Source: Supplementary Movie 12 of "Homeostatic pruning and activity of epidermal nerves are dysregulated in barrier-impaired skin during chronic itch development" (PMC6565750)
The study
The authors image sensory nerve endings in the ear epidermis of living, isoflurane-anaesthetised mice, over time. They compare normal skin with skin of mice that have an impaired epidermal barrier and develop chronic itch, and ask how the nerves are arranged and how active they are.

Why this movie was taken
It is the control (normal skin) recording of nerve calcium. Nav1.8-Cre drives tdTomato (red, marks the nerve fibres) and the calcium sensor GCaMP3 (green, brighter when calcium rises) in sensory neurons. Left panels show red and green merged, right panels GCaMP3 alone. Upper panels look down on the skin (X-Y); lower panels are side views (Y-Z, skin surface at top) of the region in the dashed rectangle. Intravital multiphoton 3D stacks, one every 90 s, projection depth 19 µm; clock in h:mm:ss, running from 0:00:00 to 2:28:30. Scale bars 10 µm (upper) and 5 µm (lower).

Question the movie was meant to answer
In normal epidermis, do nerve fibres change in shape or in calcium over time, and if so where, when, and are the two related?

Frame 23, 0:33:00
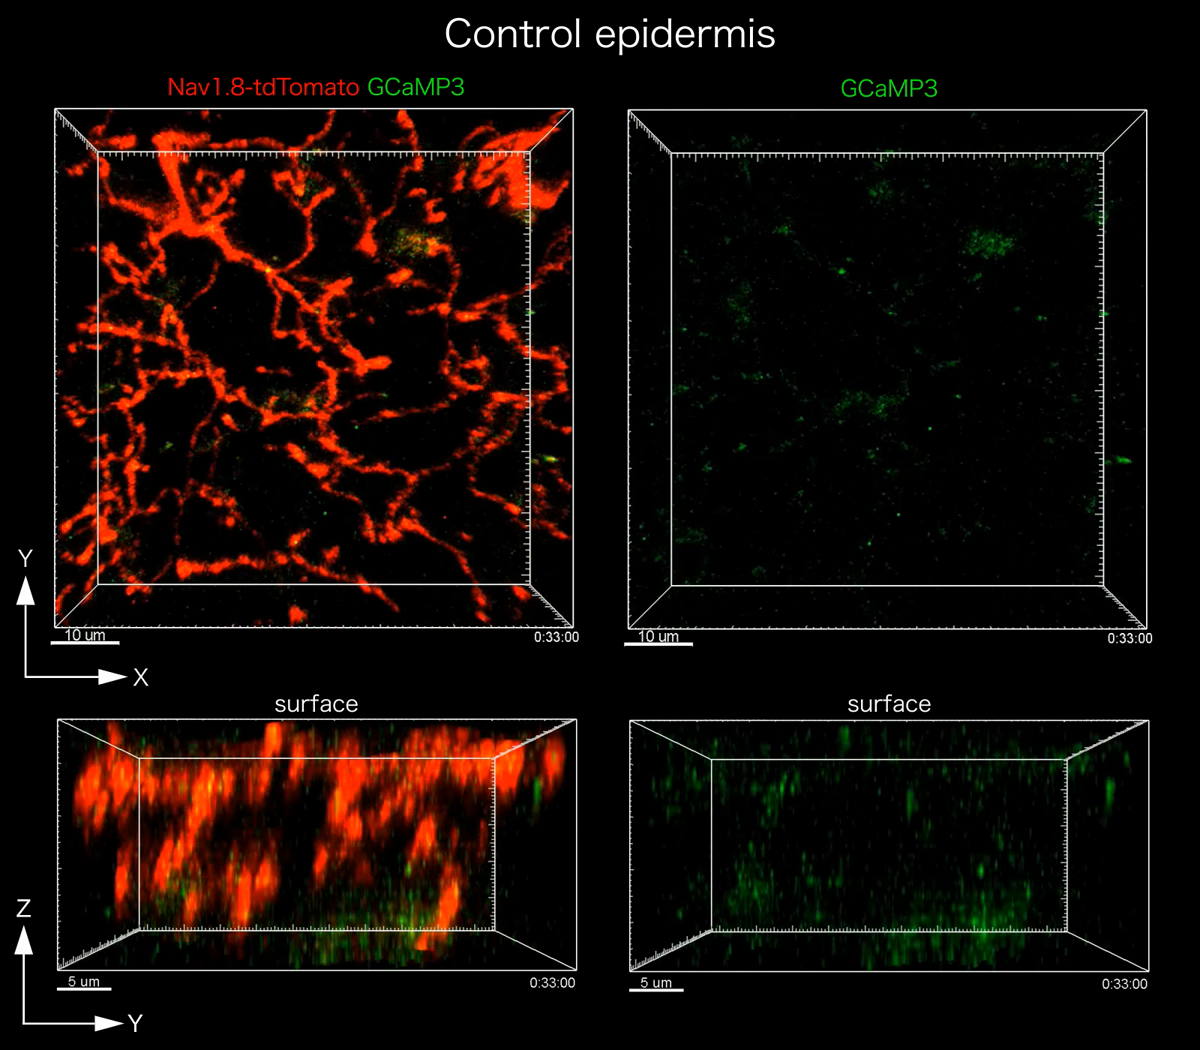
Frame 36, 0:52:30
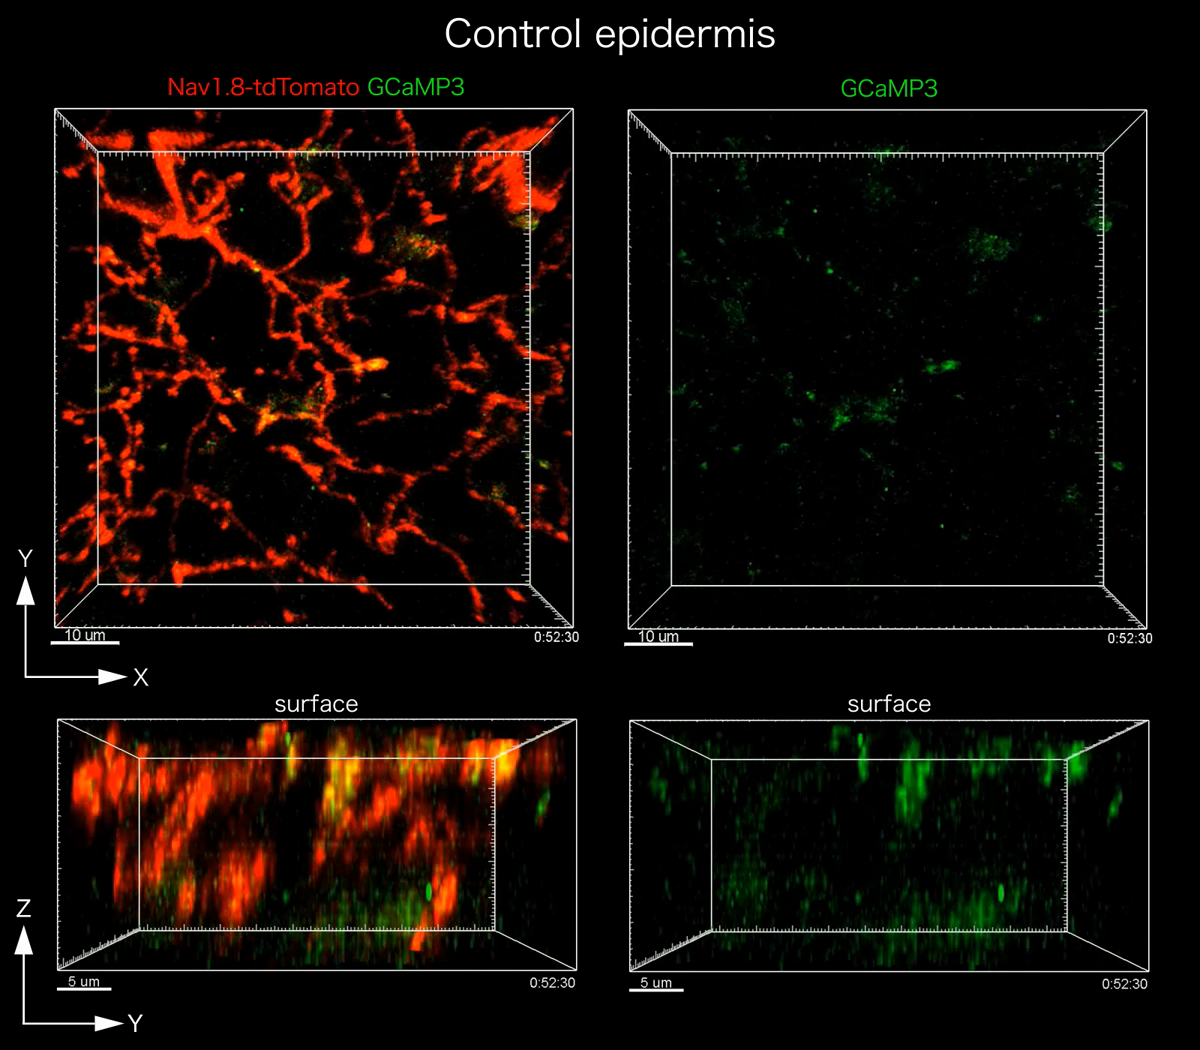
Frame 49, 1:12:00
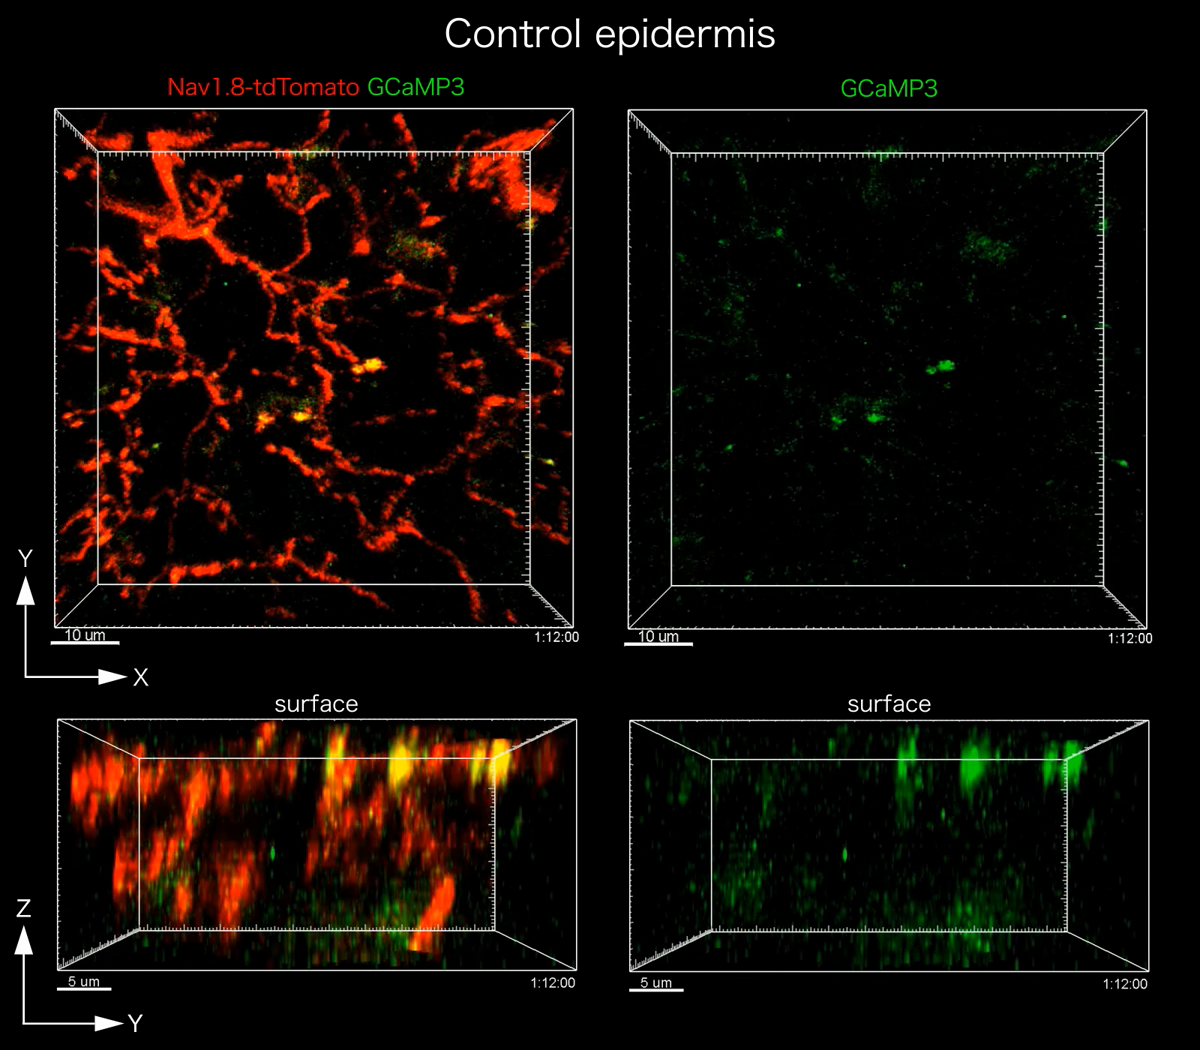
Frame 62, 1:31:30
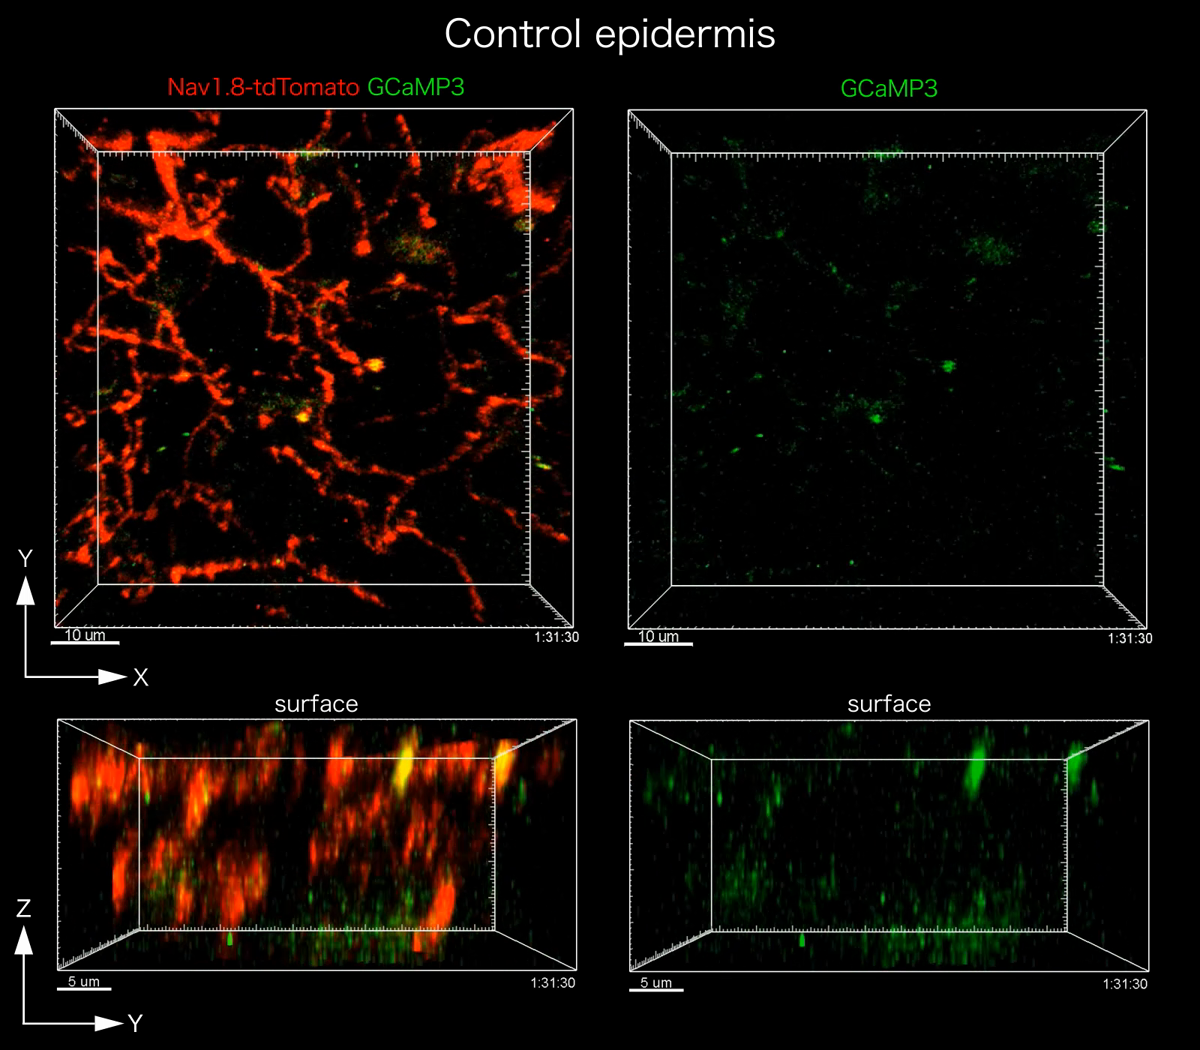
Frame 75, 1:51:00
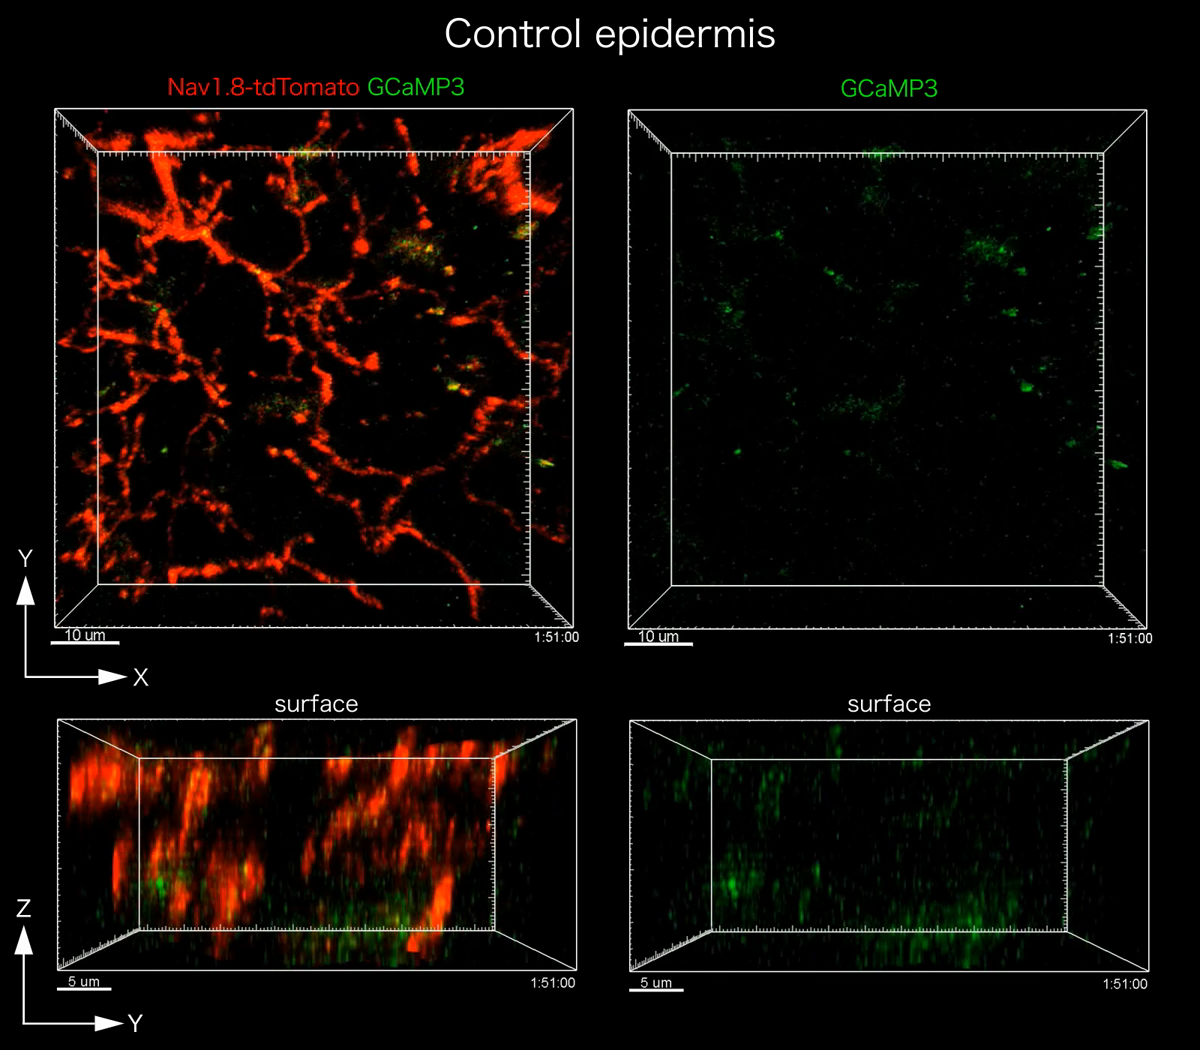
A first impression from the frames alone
Calcium stays in the top few micrometres of the endings while their shafts remain dim. Seen: from 0:51:00 GCaMP3 fills only the upper parts of several climbing fibres and condenses into compact superficial pieces, while deeper tdTomato-marked segments stay near baseline. Inference: the trigger or the breakup machinery is tied to one layer, perhaps the granular-layer tight junctions or a differentiating keratinocyte that the tips touch. Conducted firing would be expected to involve the shafts too, although weak shaft calcium could be missed.

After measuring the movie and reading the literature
Calcium marks the doomed nerve branch
In one recording of normal mouse skin, shallow nerve branches that were about to break up filled with calcium while the nerves beside them stayed much dimmer, as the original paper already reports.

Free nerve endings in skin constantly lose and regrow short stretches. The first reader saw calcium light the tops of several climbing fibres while the shafts stayed dim, and suspected a trigger tied to one layer.

What cannot be tested comes first. The movie has no tight-junction marker, its side view is a perspective projection, and it is one animal. So the layer idea can be neither proved nor fully excluded here.

The signal is real and shallow. All 5 lit regions measured jump at frame 35. Of fibre tiles in the side view, 27 of 74 in the upper part light up against 1 of 38 deeper.

The picture of several climbing fibres is mostly a viewing effect. From above, the bright material is a thin, near-horizontal branch plus a short ending, seen edge-on from the side. In 2 of 5 components there is no shaft directly below; in 3 of 5 red continues below, so dim deeper fibre is present there.

Being shallow does not seem enough. At matching projected height, 0 of 28 tiles on the left light up, and lit tissue reaches at least as deep as those dark fibres could lie. Exact depths remain uncertain by about 3 um.

What the bright pieces share is their fate. In 2 of 2 pruning events they are the pieces that break up. In the first, the adjoining stem is flat while the branch rises several-fold. In the second, 4 of 4 fragments rise; one neighbouring stem is flat and the other creeps up slightly, later.

Some results go against a clean split. Several deep regions show small increases, up to dF/F 0.9 on a very low baseline, and one shaft drifts up. A weak shaft rise is possible. A strong one is unlikely, since a rise in the Spade movie can be followed far down the shafts.

The paper reports the finding: control calcium increases were always confined to the parts pruned away, and Figure 5a-c plots this event with a silent dermal fibre. It ties pruning to new tight junctions in separate tissue without a calcium sensor.

A small addition: in one event the rise comes 3 and 6 min before two links visibly fade, an order the authors left open. Invisible severing may still come first.

Conclusion: a true, already published observation, better described by branch than by depth.

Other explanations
1. Layer alone is sufficient: about 12%. For: lit tiles 27 of 74 shallow against 1 of 38 deep. Against: 0 of 28 left tiles at matching projected height light, and lit tissue extends to about 8 um; true depth of dark fibres is uncertain by about 3 um. A junction cue at a local site is not a rival but the paper's own model (Fig. 4) and remains untested here.
2. Shaft calcium rises missed: about 10% for a rise of similar dF/F; a small rise (dF/F up to about 0.9) cannot be excluded, and brief spikes are invisible at 90 s. Against: the adjacent parent stem is flat and bright in red; in Movie 13 a rise is traced along shafts deep into the 47 um stack at frames 41-42.
3. Motion, focus or display artefact: under 2%; no jump at frame 35 and neighbours do not change.
4. Keratinocyte signal: about 3%; sensor is driven by Nav1.8-Cre and green follows red fibre.

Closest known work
PMC6565750 (source, opened) is the nearest: same movie, event and conclusion. Left as new: only the tile counts by depth and the 3 and 6 min lead below. 
PMC5919969 (opened, passages): the most apical granular keratinocytes, above the tight junction, show an about 40 min calcium rise before cornification in mouse skin; similar layer and duration (about 45 min here), but no nerves; any link is speculation. 
PMC8973397 (opened, passages): cut mouse DRG axons show a distal calcium rise before fragmentation; in culture, over hours. 
Search results only, not opened: PMC6399429 (calcium in developmental DRG axon degeneration), PMC9856751 (mechanical severing of fly dendrites).

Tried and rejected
Exact same-depth comparison: not possible from a perspective projection, only bounds. A single fixed lower edge: edges vary by about 7 um in projection. The Y label of the lower panel: contradicted by peak order. Temporal-correlation map for the axis: too noisy. Late G/R ratios: discarded, red is gone. Depth in the second event: outside the side-view region. 'Both stems flat' in the second event: withdrawn, one creeps up late.

